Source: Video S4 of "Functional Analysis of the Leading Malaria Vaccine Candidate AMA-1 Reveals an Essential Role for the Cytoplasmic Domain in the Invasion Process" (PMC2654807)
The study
The authors examine what AMA-1, a transmembrane protein of the merozoite (the form of Plasmodium falciparum that invades red blood cells), does in invasion. They express tagged or altered versions of it in cultured parasites, and film live parasites with and without R1, a peptide that binds AMA-1.

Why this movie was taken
It belongs to the films made without R1, the reference for those with the peptide. It shows live merozoites and human erythrocytes in culture medium at 37°C and 5% CO2 on a widefield microscope. The image is greyscale transmitted light, with no fluorescent marker shown. The exact parasite line is not stated for this movie (3D7 or a 3D7-derived line is likely). Single panel; 1 frame per second, 294 s in total, with a clock in seconds at top left. No scale bar. The file repeats frames: about 295 are distinct.

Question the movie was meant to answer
When merozoites meet an uninfected red cell, how do the parasites and the red cell behave, does the red cell's shape change, and when?

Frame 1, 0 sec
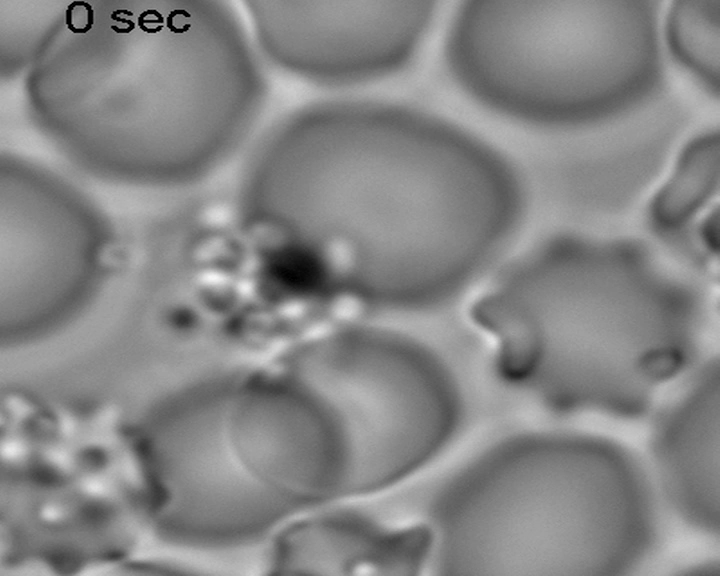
The system is the brief extracellular step of the *Plasmodium falciparum* blood cycle, when merozoites leave a spent host cell and must enter a new erythrocyte. From other work, a merozoite attaches, turns its apical end to the membrane, and releases proteins from its micronemes and rhoptries. AMA-1 on its surface binds the RON complex inserted into the red cell, helping form the tight junction through which the parasite's actomyosin motor pulls it inside. R1 blocks that binding. This film lacks R1, so it shows how parasite and red cell behave when AMA-1 is unobstructed.

A schizont appears to have ruptured already: a cluster of small, refractile merozoites surrounds a dense dark body, almost certainly the haemozoin left from haemoglobin digestion, and no host membrane encloses them. The merozoites remain crowded against the large neighbouring erythrocyte and near the two overlapping cells below, while a separate small body, probably a dispersed merozoite, touches the edge of the cell to the left. These candidate hosts still have smooth outlines, so no strong deformation is evident yet. A few other cells are already crenated, including the spiky one to the right; their history is unknown, so crenation alone cannot be taken as proof of invasion.

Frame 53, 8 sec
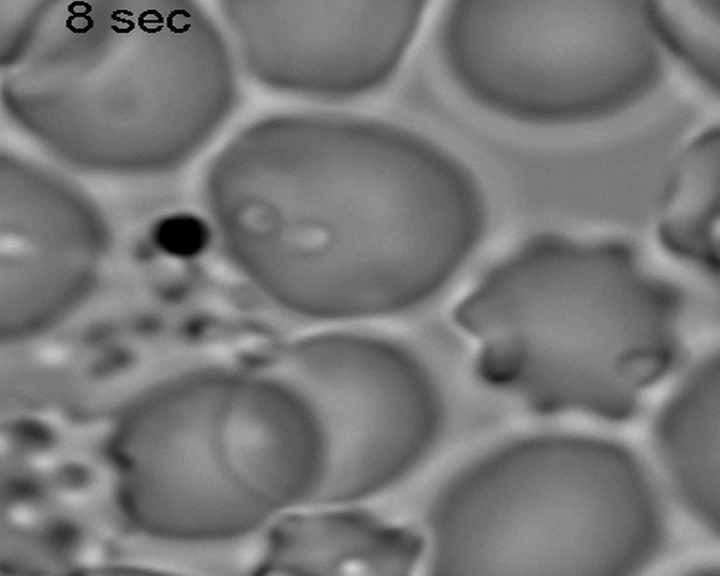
The merozoites are separating from the spent schizont and making their first contacts with new hosts. Within 8 s the tight cluster loosens into individual bodies spread toward the left-hand and lower cells, and the haemozoin remnant moves clear of the large erythrocyte. Merozoites do not swim, so this spread probably combines leftover momentum from egress, diffusion and local flow.

The small body that was at the left cell's edge lies over its face by 2 s and stays there, consistent with attachment. Two bodies now lie over the large erythrocyte, while one over the rear cell of the overlapping pair shifts to its rim and is then lost from view. Early contacts, known to be weak and reversible, would allow such shifting. Lying over a cell in transmitted light does not show entry.

The large erythrocyte's left margin becomes briefly more pointed, then blunter, as the cell shifts toward the remnant. This may be an early membrane response or simple jostling; no host has crenated.

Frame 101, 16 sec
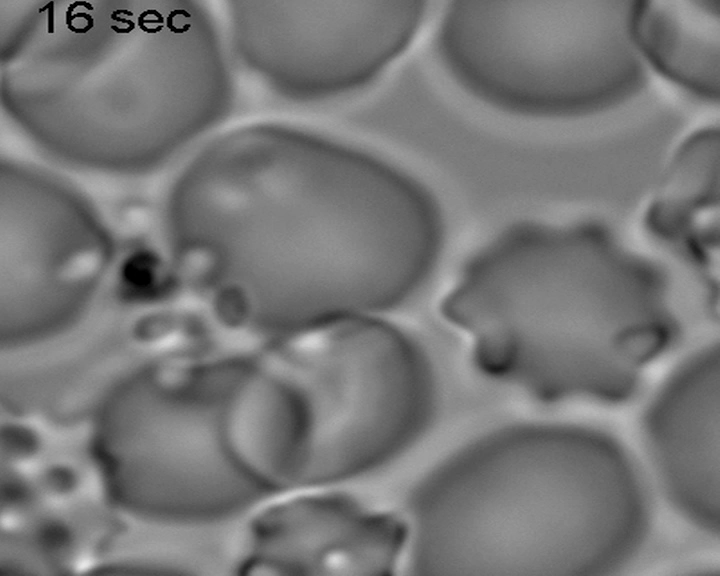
Merozoites are now engaging several erythrocytes at once, and the host membranes are beginning to yield where they touch. Those still free between the cells gather against nearby surfaces. By 12 s a row of them lines the large erythrocyte's margin, which is briefly flattened and creased there, then rounds up by 13 s. This favours a membrane response over the simple jostling I allowed earlier, though crowding could contribute.

By 16 s the front cell of the overlapping pair has a shadowed depression beside a merozoite at its upper rim, and its border with the rear cell looks distorted. The left cell now tapers toward a merozoite near its edge.

In other work, such brief deformations precede entry and depend on EBA and Rh adhesins and probably the parasite's motor, upstream of AMA-1–RON binding. Bodies still shift over the hosts, so attachment looks reversible. Focus also changes, so disappearance would not prove entry. No host has newly crenated.

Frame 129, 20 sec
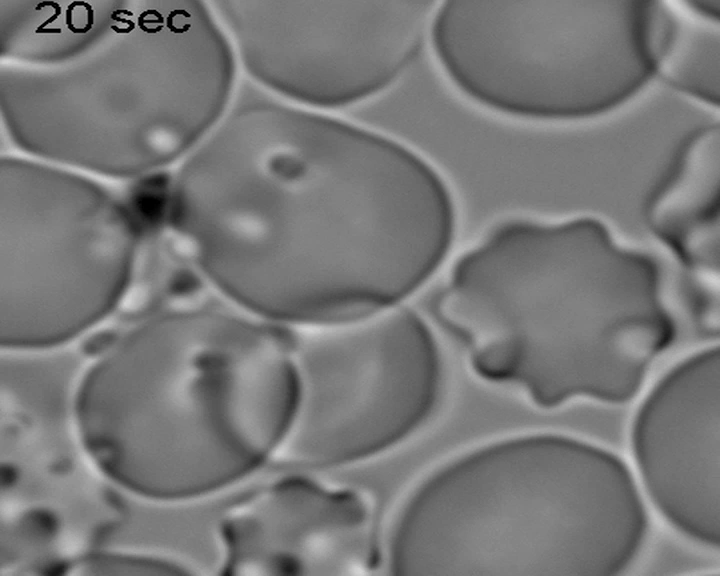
The front cell of the overlapping pair undergoes a strong deformation that appears and partly relaxes within seconds. At 17 s merozoites line its flattened upper margin. By 19 s the membrane beside one of them is sharply folded, and at 20 s the outline is rounder, with a dark crease still running from a parasite over its face. This speed suggests that adhesin-bound merozoites, probably using their motor, locally pull or wrap a membrane that then springs back. Overlap with the rear cell adds to the shading, so the crease's depth is uncertain.

The large erythrocyte responds in the same way but more briefly: at 18 s its far margin folds into a pocket around a merozoite, and by 19 s the outline is smooth again with that parasite lying farther in, so release of the membrane did not require detachment. A second body stays over this cell.

The left cell's taper has relaxed without its outline crenating, so that distortion was transient too. Another body now overlies the upper-left cell. The haemozoin remnant drifts into the gap between cells. No entry is demonstrable, and no host has newly crenated.

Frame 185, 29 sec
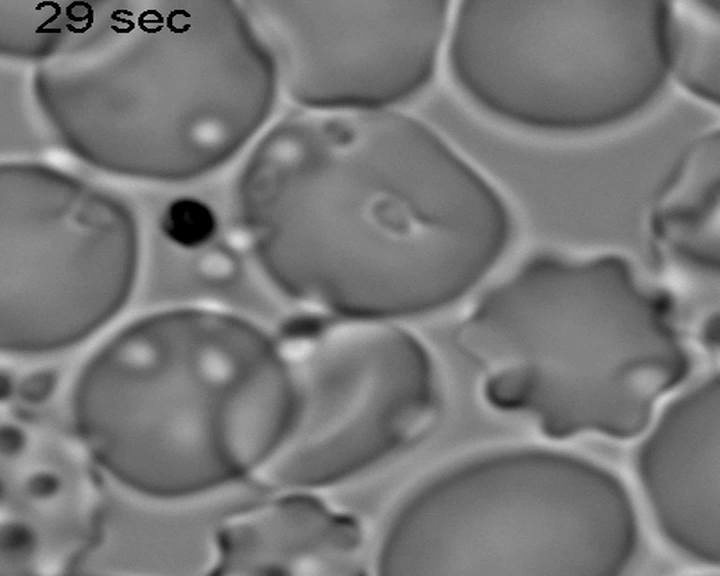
Merozoites are now spread over all the nearby hosts, and deformation is shared among several cells. The large erythrocyte gathers parasites along its margin facing the haemozoin remnant. By 28 s another lies over its centre, and at 29 s a short crease runs from that parasite as the cell's far side becomes more angular. The rear cell of the overlapping pair carries a merozoite from 23 s, which reaches its outer rim by 28 s while a fold across the cell sharpens. The left cell wrinkles beside a parasite.

The front cell has rounded up although bodies still lie over it, so deformation can end without visible detachment or proven entry. The persistent part of its earlier "crease" is the rear cell's edge seen through the overlap; only the shading near the parasite was transient.

Creases next to parasites suggest adhesin-linked traction, though crowding may contribute. Merozoites switch between bright and dark with focal height, so that change does not mark entry. No host has newly crenated.

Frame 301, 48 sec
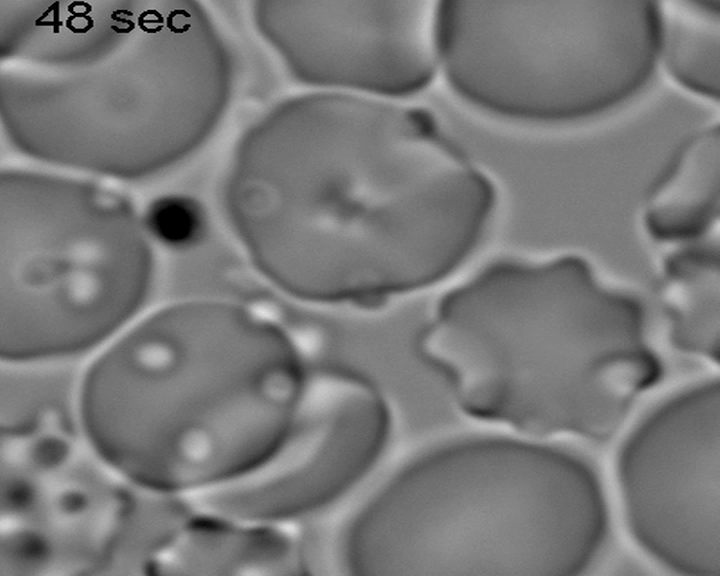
Merozoites keep probing hosts through repeated, reversible contacts, and one now looks as if it is entering the large erythrocyte. From 41 s a body that had lain over its face straddles the rim facing the overlapping pair, and a free body swings in beside it by 44 s. The rim bulges at 46 s, and at 47–48 s a parasite forms a dome there, its outer half projecting and its fainter inner half lying behind the outline, with the membrane darkened on either side. In another film of this study without R1, a merozoite seen from the side passes through a similar dome as it enters over about 8 s. A parasite lying across a curved edge could mimic this briefly.

Elsewhere this membrane folds near parasites at 32 s and smooths by 41–44 s. A dark dimple then appears near the centre at 46 s and is star-shaped at 48 s, with a creased upper rim beside another merozoite. An out-of-focus parasite could be pulling there, or echinocytosis could be starting.

The front cell folds sharply at its lower-left side at 35 s, relaxes by 38 s, creases again beside a lower parasite at 44 s, then smooths with the body still present. The left cell gathers merozoites but stays smooth.

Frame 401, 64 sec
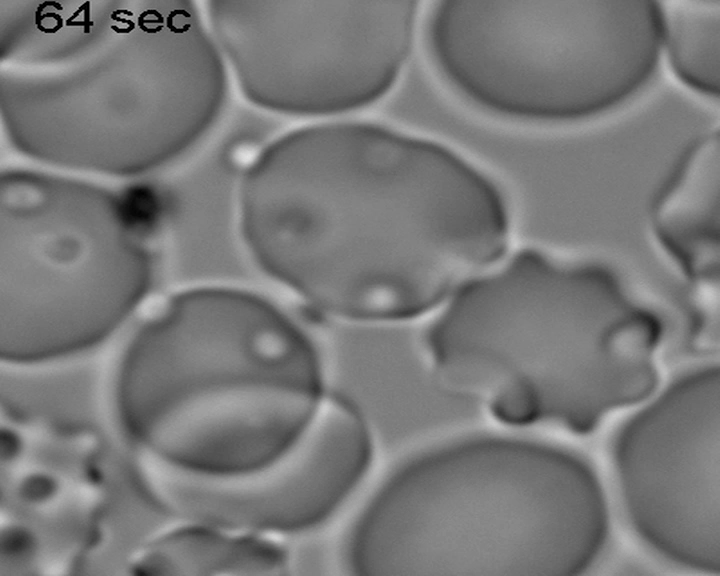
The large erythrocyte appears to take in the parasite at its rim. The dome there flattens at 49–50 s, and by 51–54 s the outline is smooth, with a faint disc just behind it. Passage within about 6 s of the first bulge fits internalization, which averages 10–11 s in other work (PMC4344246), although the disc fades when focus changes and its depth is not measured. A second body, beside a small fold at the corner of the same rim at 49–50 s, lies just inside the outline as a tapered body from 51 s and is round by 60 s. It may have entered too, or be pressed to the surface.

The central pucker shifts toward the far side by 53 s, notches that margin at 55–56 s, returns nearer the centre by 58–61 s, and leaves most of the face smooth at 64 s. Such roaming, reversible distortion fits traction by another merozoite better than the start of echinocytosis that I considered at 48 s.

The front cell buckles at 58–60 s. A parasite held against its rim within a dark crescent then lies just inside a rounded outline from 62 s, attached or internal, while another ends up between this cell and the large erythrocyte. The left cell wrinkles at 61 s, then smooths. No host has newly crenated.

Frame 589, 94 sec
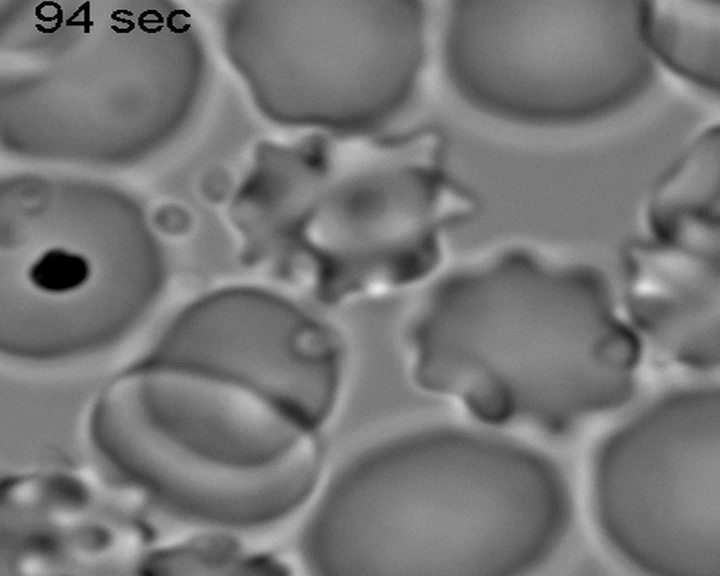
The large erythrocyte becomes an echinocyte, the first new crenation in this film, about 30 s after a merozoite appeared to pass through its rim. In other work, crenation begins on average 31–38 s after internalization ends (PMC4344246), so the delay supports that entry.

Another merozoite also acts on this host. At 65 s the far margin is notched, and by 67 s a tapered body lies beside that place. It crosses the face by 69 s, where its narrow end draws up a fold, and by 74 s it sits against a shadowed pocket near the side facing the left cell. This mobile body probably caused the earlier roaming puckers. The nearby margin stays creased and notched to 79 s and is scalloped by 83 s, while the far side is still smooth. Spikes cover much of the cell by 88 s, and it is compact and fully spiculated at 94 s.

This change spreads and does not relax. Crenation follows rhoptry discharge but also occurs when AMA-1–RON binding is blocked (PMC4344246), so it is not itself proof of entry, and either merozoite could be its trigger. Inserted rhoptry lipids are one proposed cause; blocking the Gardos channel did not prevent it (PMC8206130).

Free bodies remain outside. The front and left cells carry parasites without crenating, so contact alone is not enough.

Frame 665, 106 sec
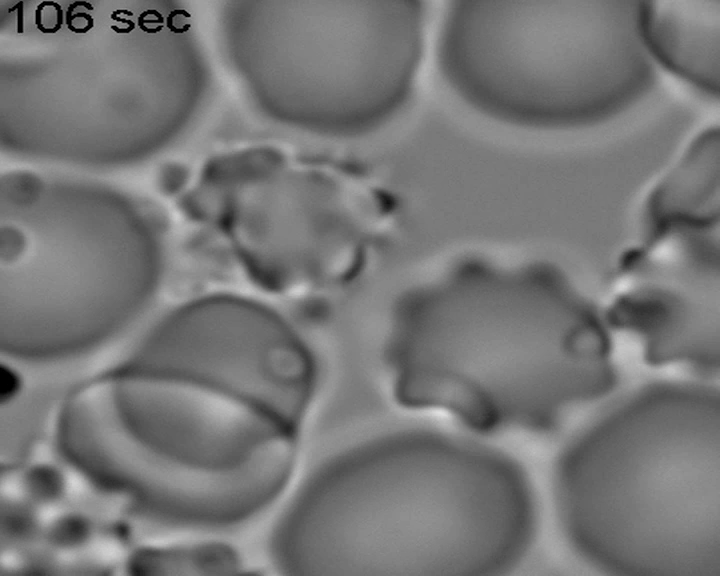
The newly crenated large erythrocyte stays an echinocyte, but its surface reorganises. Its long spikes are still prominent at 97 s, blunt from 99 s, and by 102–106 s give way to a rounder body fringed with small dark projections. In other work, echinocytes can progress toward rounder forms with finer spicules as volume loss or membrane imbalance continues. That could be happening here, although turning of the cell and a focus shift would also alter how the spikes look. The lack of recovery fits a sustained response rather than brief pulling.

Small bodies remain outside beside it, and another becomes clear between it and the front cell of the overlapping pair, so not all nearby merozoites have entered. Any parasite already inside cannot be followed through the spiculated surface. The front cell keeps its rim merozoite through slight, reversible creasing, and the left cell stays smooth with bodies over it. The haemozoin drifts across that same cell without visibly deforming it, as expected for an inert remnant.

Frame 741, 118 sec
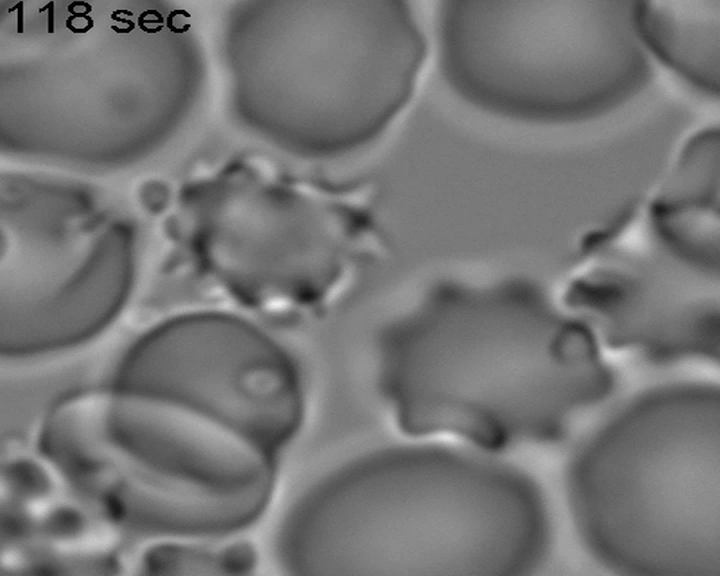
The left cell, which had stayed smooth despite carrying parasites, now deforms strongly. A body appears near its inner margin by 112 s, and the outline stays round through 117 s. At 118 s a broad crease runs across the face, and the membrane puckers beside small bodies at the upper edge. This onset within about a second, next to bodies, fits adhesin-linked pulling or wrapping by a merozoite. It cannot yet be told from the start of commitment, since no entry or crenation is visible in this cell.

The crenated host stays an echinocyte, and its spikes are prominent again from 112 s. The rounding I read at 106 s as possible progression was therefore more likely turning or focus. At least one body remains outside it.

The front cell of the pair rounds up as the overlap narrows, relieving contact distortion. Its parasite stays near the rim, alternating between a bright spot and a ring, probably with focal height, so this does not show entry.

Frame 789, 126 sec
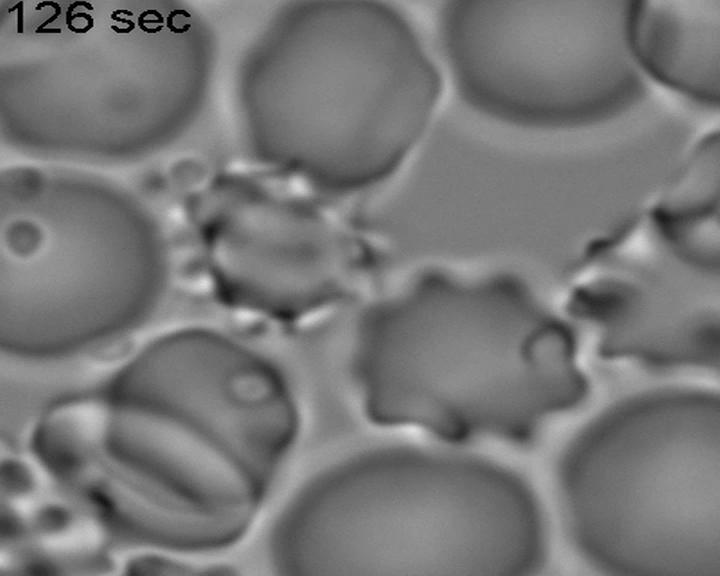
The left cell recovers almost at once from its strong deformation. The broad crease is largely gone by 119 s, the margin is still tapered at 120 s, and the cell is round by 122 s and remains so at 126 s, with two bodies over it. Such rapid recoil fits an elastic spectrin-backed membrane released from brief merozoite traction, and shows no crenation beginning here. It does not exclude commitment, because in other work the host often relaxes before entry and crenates only later. The two bodies could be attached above or below the cell, so entry remains undemonstrated.

The front cell of the pair keeps its parasite near the rim but becomes more angular by 126 s, as does its partner's lower edge. Weak traction or contact between the two cells could explain this.

The crenated host stays spiculated, now pressed against the cell above it, and small bodies remain outside it. Its sustained response contrasts with the left cell's seconds-long one.

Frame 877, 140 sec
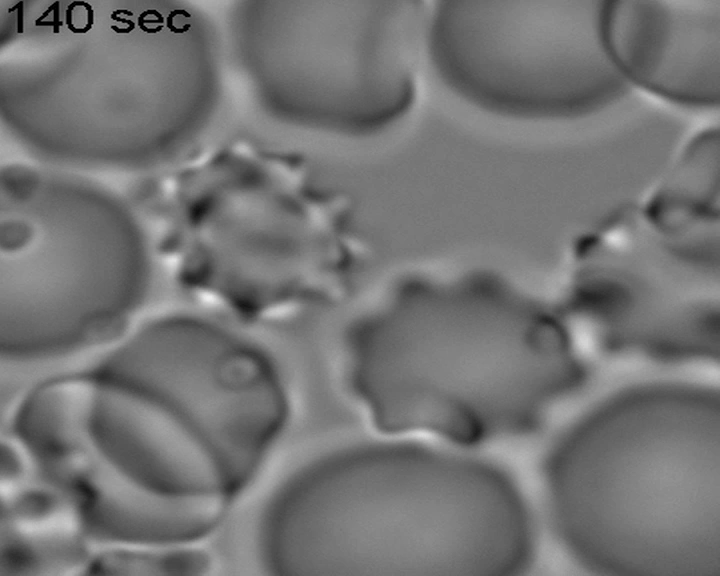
The front cell of the overlapping pair holds its parasite in place while its membrane remains only mildly distorted. Its angular margin rounds by 130 s, then shallow corners and shading return below the parasite and remain at 140 s. Renewed weak traction could cause this, as could an early whole-cell change, but there are no spikes yet. The parasite's steady position near the rim suggests firm attachment or residence inside; its ring-like appearance cannot decide between them. The overlap with the partner cell widens again, so mechanical contact may contribute.

The left cell stays round with its two bodies. A third, previously between it and the front cell, comes to overlie its lower rim without provoking a visible response.

The crenated host separates from the cell above and keeps its spikes, so pressure from that neighbour is not needed to maintain them. A body beside it is no longer distinct at 140 s, which does not show entry. The neighbour's edge folds abruptly at 135 s with no parasite visible there, a reminder that contact or tilting can also reshape these flexible cells.

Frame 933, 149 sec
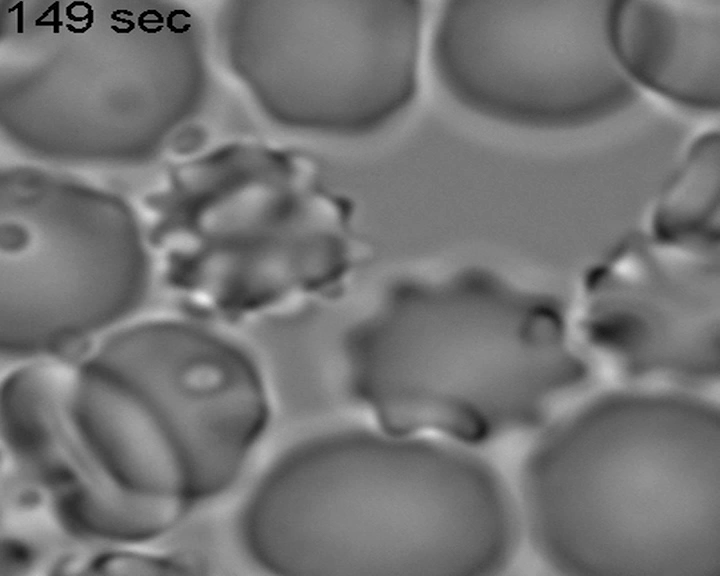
The rear partner of the overlapping pair deforms abruptly and, unlike earlier hosts, does not recoil. A groove folds along its length by 141 s, on the side lying against the cell that was already crenated when filming began, and the partner is still bent and indented at 149 s. Being squeezed between that spiky cell and the front cell could hold this bend, as could tilting; merozoite traction is possible, but no parasite is clear at the groove, and the partner has no spikes of its own.

The front cell keeps its shallow corner and shading. Its parasite lies somewhat farther in from the rim by 149 s, so it or the cell has shifted; its turn to a bright spot from 145 s again probably reflects focal height, not entry.

A small body is clear outside the echinocyte from 143 s, touching the gap beside the cell above, so at least one nearby merozoite remains free. The echinocyte keeps its spikes while its face is rearranged, probably by turning. The neighbour's fold opens by 143–144 s without crenation, favouring tilting or contact. The left cell's margin becomes slightly angular only at 149 s.

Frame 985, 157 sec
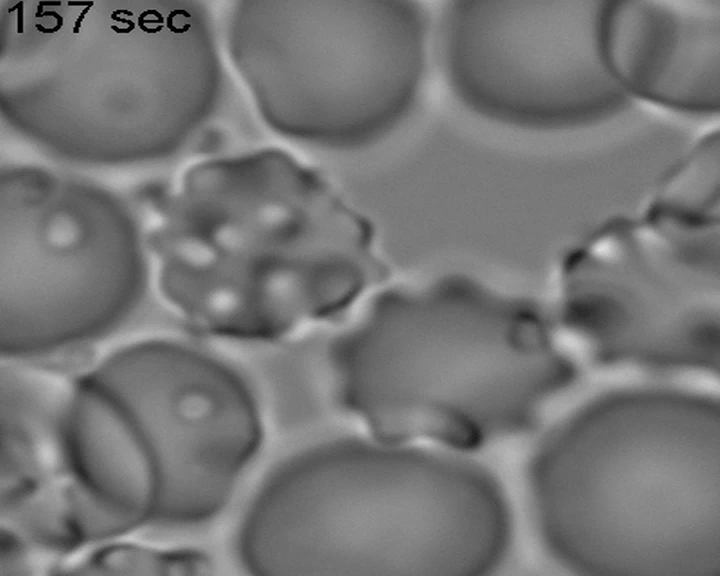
The large erythrocyte begins to recover from crenation. Its marginal spikes shorten into knobs between 152 and 157 s while its outline spreads, covering roughly a quarter more area at 155–157 s than at 150 s. Turning or focus could rearrange the knobs, but together with the spreading outline they suggest that the spectrin-backed membrane is relaxing and the cell re-expanding after about a minute as a full echinocyte.

The rear partner unfolds rather than crenates. Its long groove opens by 154 s as the cell slides across the neighbour that was crenated from the start, and the bumps that then mark its exposed side lie where the two overlap. They are most simply that neighbour's knobs seen through it; the part against the front cell stays smooth.

A body over the left cell travels from near the middle of its visible face toward its upper inner margin, so it is probably still mobile on the surface rather than lodged inside. The host stays smooth, so this movement exerts little visible traction. The front cell keeps its parasite and shallow corner without crenating.

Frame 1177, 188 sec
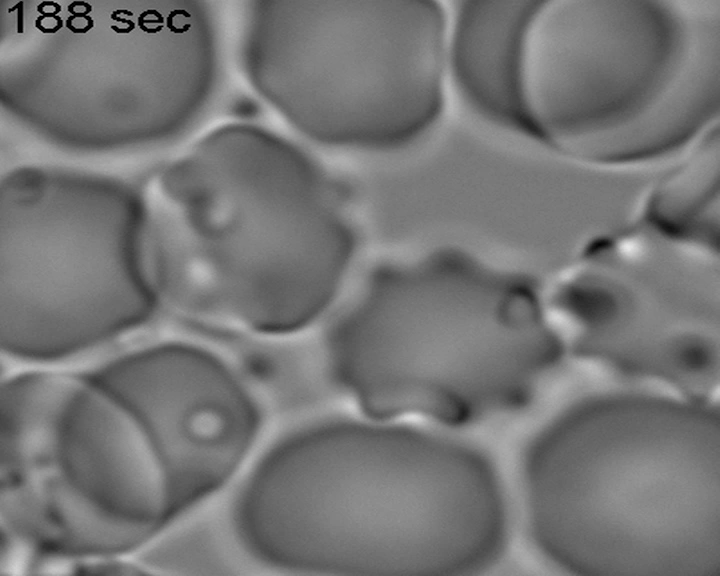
The large erythrocyte, after about a minute as a full echinocyte, continues to recover its smooth shape. By 162 s its side away from the left cell spreads outward, by 167 s most knobs are gone, and the cell then stays broad, covering nearly the area it did just before it crenated. The smoothing persists for over 20 s, so turning or focus alone cannot explain it. Flippases correcting a lipid imbalance between the membrane leaflets have been proposed for such recovery (PMC4344246); restored volume could also contribute, but neither is reported here. A small blister is clear at its rim at 172–177 s and faint by 188 s.

Two bodies persist over this host and could be attached or internal. In other work, echinocytes often fail to recover quickly when AMA-1–RON binding is blocked (PMC4344246), so recovery supports completed invasion without proving it.

The rear partner's outline is smooth and rounded by 188 s, with knobs showing only where the crenated neighbour overlaps it. The front cell keeps its parasite and angular margin without spikes. The left cell flattens, then indents, where the recovered cell meets it, probably through contact.

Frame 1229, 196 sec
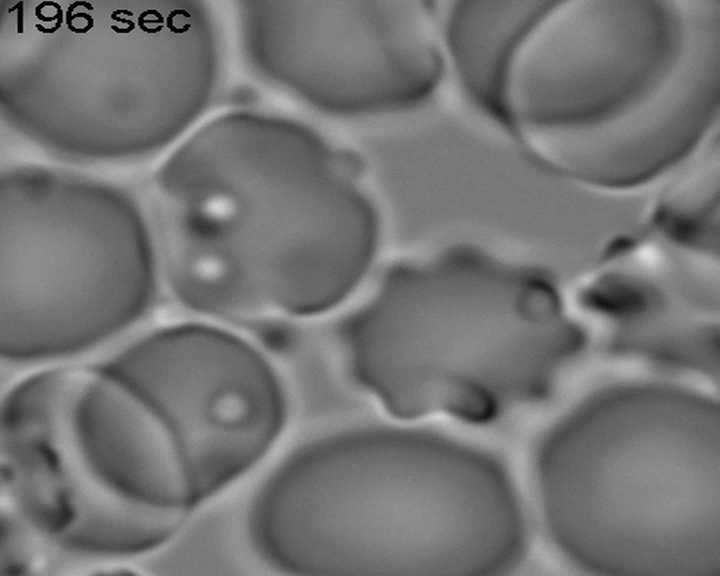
The recovered large erythrocyte keeps relaxing toward a smooth shape, with no return to crenation. Its right-hand corner rounds and the puckered shading near its upper-left edge fades by 192–195 s. The blister is clear at the rim again from 190 s, so its faintness at 188 s was probably focus; it could be a shed-membrane bleb or an attached body.

Its two bodies stay a similar distance apart. The lower barely changes, while the upper turns from a ring into a bright spot with a dark partner whose position swings around it. This suggests a body wobbling or turning on a tether, or two bodies at different depths. A merozoite on the surface and one newly inside could both do this.

The left cell's indentation springs out by about 192 s as a gap opens, confirming contact as its cause. The front cell rounds with its parasite still in place. Dark marks sharpen over its partner's outer side by 195 s, where the long-crenated neighbour overlaps it, so they are probably that cell's knobs rather than a new response. A free body remains in the gap below the recovered host.

